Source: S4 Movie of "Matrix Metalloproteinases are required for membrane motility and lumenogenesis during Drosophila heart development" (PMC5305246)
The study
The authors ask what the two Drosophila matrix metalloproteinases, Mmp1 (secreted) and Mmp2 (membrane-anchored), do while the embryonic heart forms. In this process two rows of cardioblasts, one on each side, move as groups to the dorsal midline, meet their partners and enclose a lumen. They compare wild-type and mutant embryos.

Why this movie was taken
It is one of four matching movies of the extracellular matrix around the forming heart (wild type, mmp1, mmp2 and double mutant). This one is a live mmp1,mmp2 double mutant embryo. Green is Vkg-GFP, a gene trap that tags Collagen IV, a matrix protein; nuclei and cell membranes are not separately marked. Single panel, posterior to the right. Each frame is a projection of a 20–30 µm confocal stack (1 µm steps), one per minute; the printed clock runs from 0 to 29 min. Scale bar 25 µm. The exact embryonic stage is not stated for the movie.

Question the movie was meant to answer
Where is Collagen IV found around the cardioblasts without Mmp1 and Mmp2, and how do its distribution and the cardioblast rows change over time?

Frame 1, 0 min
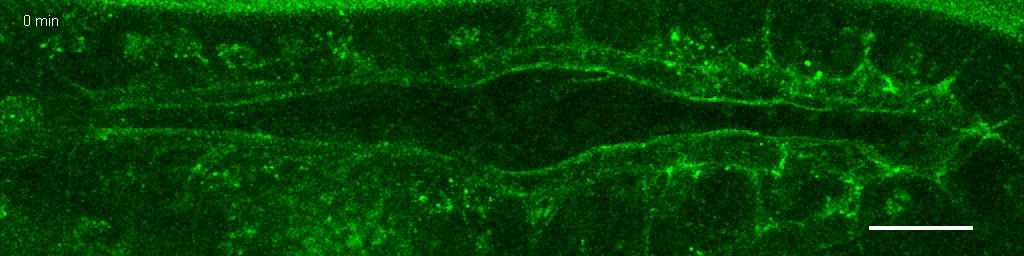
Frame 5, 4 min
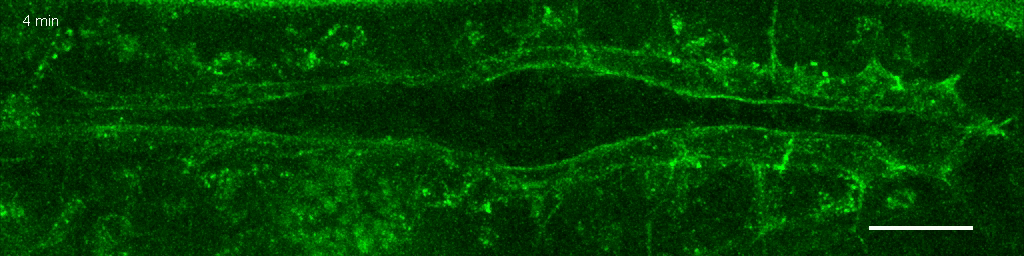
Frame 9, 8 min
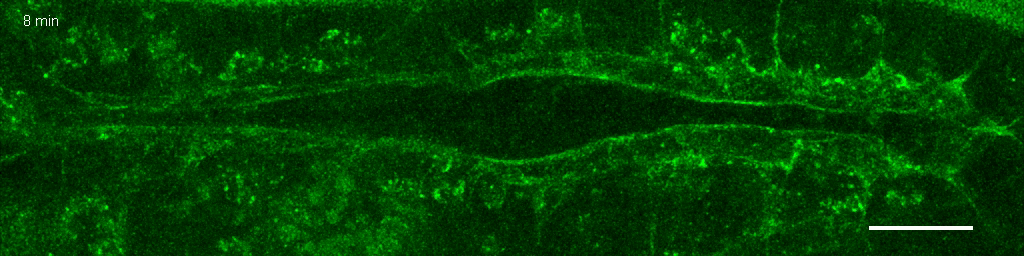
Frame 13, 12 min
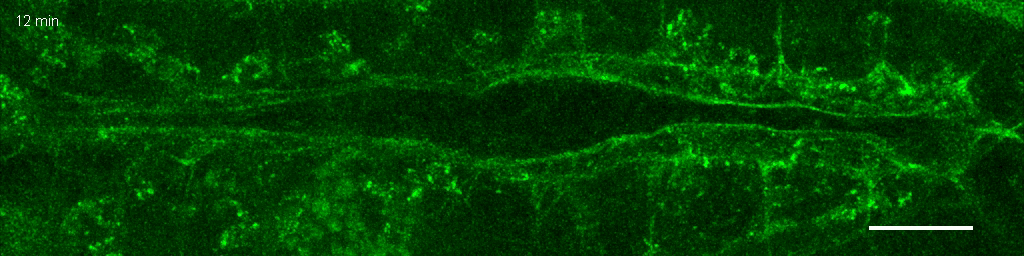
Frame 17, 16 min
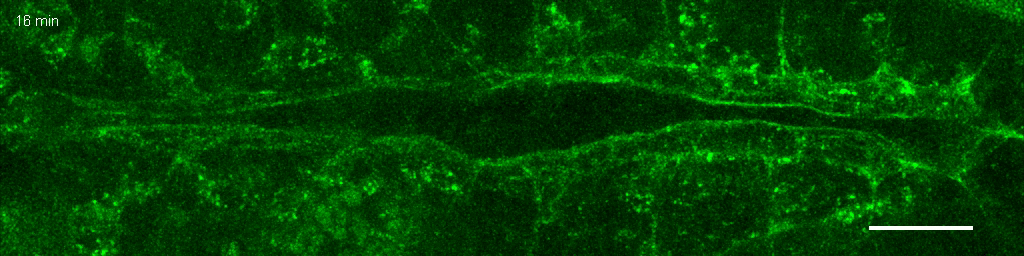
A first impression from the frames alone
The posterior heart matrix is displaced in a graded way along the axis, suggesting axial extension alongside midline closure. Seen: the posterior tent junctions, the bright comma-shaped bar and the tip of the opposite row all move about 6-7 µm posteriorly over the movie. The strand farther forward moves about 5 µm, a more anterior strand on the other side only about 2-3 µm, and the branch point near mid-length hardly at all. Uniform stage drift would move them all equally. Inference: the posterior half lengthens by several per cent, or is pulled by posterior tissue, while the matrix stays attached. The notes mention a posterior shift but not the gradient. Axial stretch could use up matrix slack and affect how fast the rows close, and the double mutant matrix still accommodates it.

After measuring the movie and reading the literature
Forming fly heart often lengthens while closing
In 5 of 6 movies the middle of the forming fly heart stretched head-to-tail by about 4-12% within half an hour while its two sides closed, including both normal embryos; one of the two protease-deficient double mutants did not show it.

Two limits come first. No z data exist, so flattening of the embryo cannot be excluded, and one of the two double-mutant movies goes against the claim.

As the embryonic fly heart forms, two rows of cardioblasts approach the midline. The first reader noticed that in this mmp1,mmp2 double mutant the landmarks slide backwards, more so the farther back they are. That is correct. Tracking the Collagen IV pattern gives displacements from about -4 µm in front to +8 µm behind in 29 minutes, a slope of 5.9%. Controls with drift or pure closure give no slope, and an imposed 6% stretch is recovered. The posterior half stretches 4.6% even with textured tiles only; the forward motion of the front rests on few such tiles.

It is not special to the double mutant. Central stretch is 12.4% in wild type, 9.1% in mmp2, 4.1% in mmp1 and 11.6% in wild-type nuclei, hence 5 of 6 movies. The exception, double-mutant nuclei, has no net central gradient (0.8%) and its rows shear past each other, although each row's path still lengthens about 5%. In all, 11 of 12 row paths lengthen; the mmp1 lower row shortens 3.1%. In the one wild-type embryo with nuclei, the same cells end 8-9% farther apart, so there the matrix is not simply sliding.

Rigid tilt could mimic at most 0.8%, and full loss of curvature about 4.2%; 4 of 6 whole-length slopes exceed that. In this movie and in wild-type nuclei, lateral tissue stretches as much as the rows, which suggests, but does not show, that the dorsal sheet lengthens and carries the heart. Local stretch follows local closing in both wild-type movies only; three mutants are weak and not significant, and the fourth is zero. Cause, use of matrix slack and effect on closing speed are untested.

The parts of the source paper that I read, with Figs 2 and 6 and S2 Table, cover medial speed, protrusions and Collagen IV intensity, not axial extension; Fig 5 and other figures were not opened. The closest report states that epidermis and trachea elongate anteriorly after dorsal closure during head involution. What remains as new is a measured profile for the heart rows; I found none in passages and searches made. I score it as real motion, probably an ordinary consequence of embryo-scale movement, with one embryo per movie.

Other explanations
1. Stage drift: excluded; displacement is not uniform and a uniform shift gives zero slope. 2. Rigid tilt: at most 0.8% for a 30 µm stack over 240 µm; under 3%. 3. Flattening of a curved embryo during imaging: at most 4.2% averaged over the field if the full 30 µm sag vanished, though locally it could be more; could explain 2 of 6 movies (mmp1, S8 whole-length) and part of the rest; not testable here (about 20% as main cause). 4. Straightening of bowed rows only: 11 of 12 row paths lengthen; fits the mmp1 lower row (about 10%). 5. Aperture error along smooth lines: textured tiles and nuclei also show the slope, but not secure at this movie's anterior end (about 5%). 6. Pull from posterior tissue alone: disfavoured by forward motion of anterior tiles in S1, S3, S5 and, less securely, S4. 7. A double-mutant effect: disfavoured; both wild-type movies show larger central slopes.

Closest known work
Nearest: PMC13260368 (opened by passages): on completion of dorsal closure, as head involution takes place, epidermis and tracheal system elongate toward the anterior; Collagen IV::GFP displacement correlates with the trachea. Same: axial elongation of attached tissue at about this time. Differs: not the heart, no strain profile along cardioblast rows. What is left as new: a number and a profile for the heart rows. PMC13227416 (opened): AP length of the heart opening, closure rate, cardioblast speed; no row strain in passages read. PMC11947472 (opened): cell-matching model with fixed row ends; no whole-row extension in passages read. PMC11698496 (opened): niche cells migrate with cardioblasts; posterior shifts only in robo mutants. PMC5825839 (opened): heart outflow attachment and tension. PMC3077405 (opened): epidermal cell elongation in dorsal closure. PMC9148979 and PMC4068974 seen in search only.

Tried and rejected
Unfiltered tracking of 266 tiles included migrating blood cells and noise; replaced by the forward-backward filter. Scale-bar tiles gave false zeros, removed in a check. A texture/time-course run stopped after the main movie on invalid values, so the texture filter was applied to this movie only. Epidermal landmark test not run: the bright edge strip has no clear texture to track. Ranking genotypes by stretch not claimed (one embryo each, unmatched stages). Strain-closing coupling as a general rule rejected (2 of 6 movies; S8 rho 0.01). Black final frame of S8 dropped.

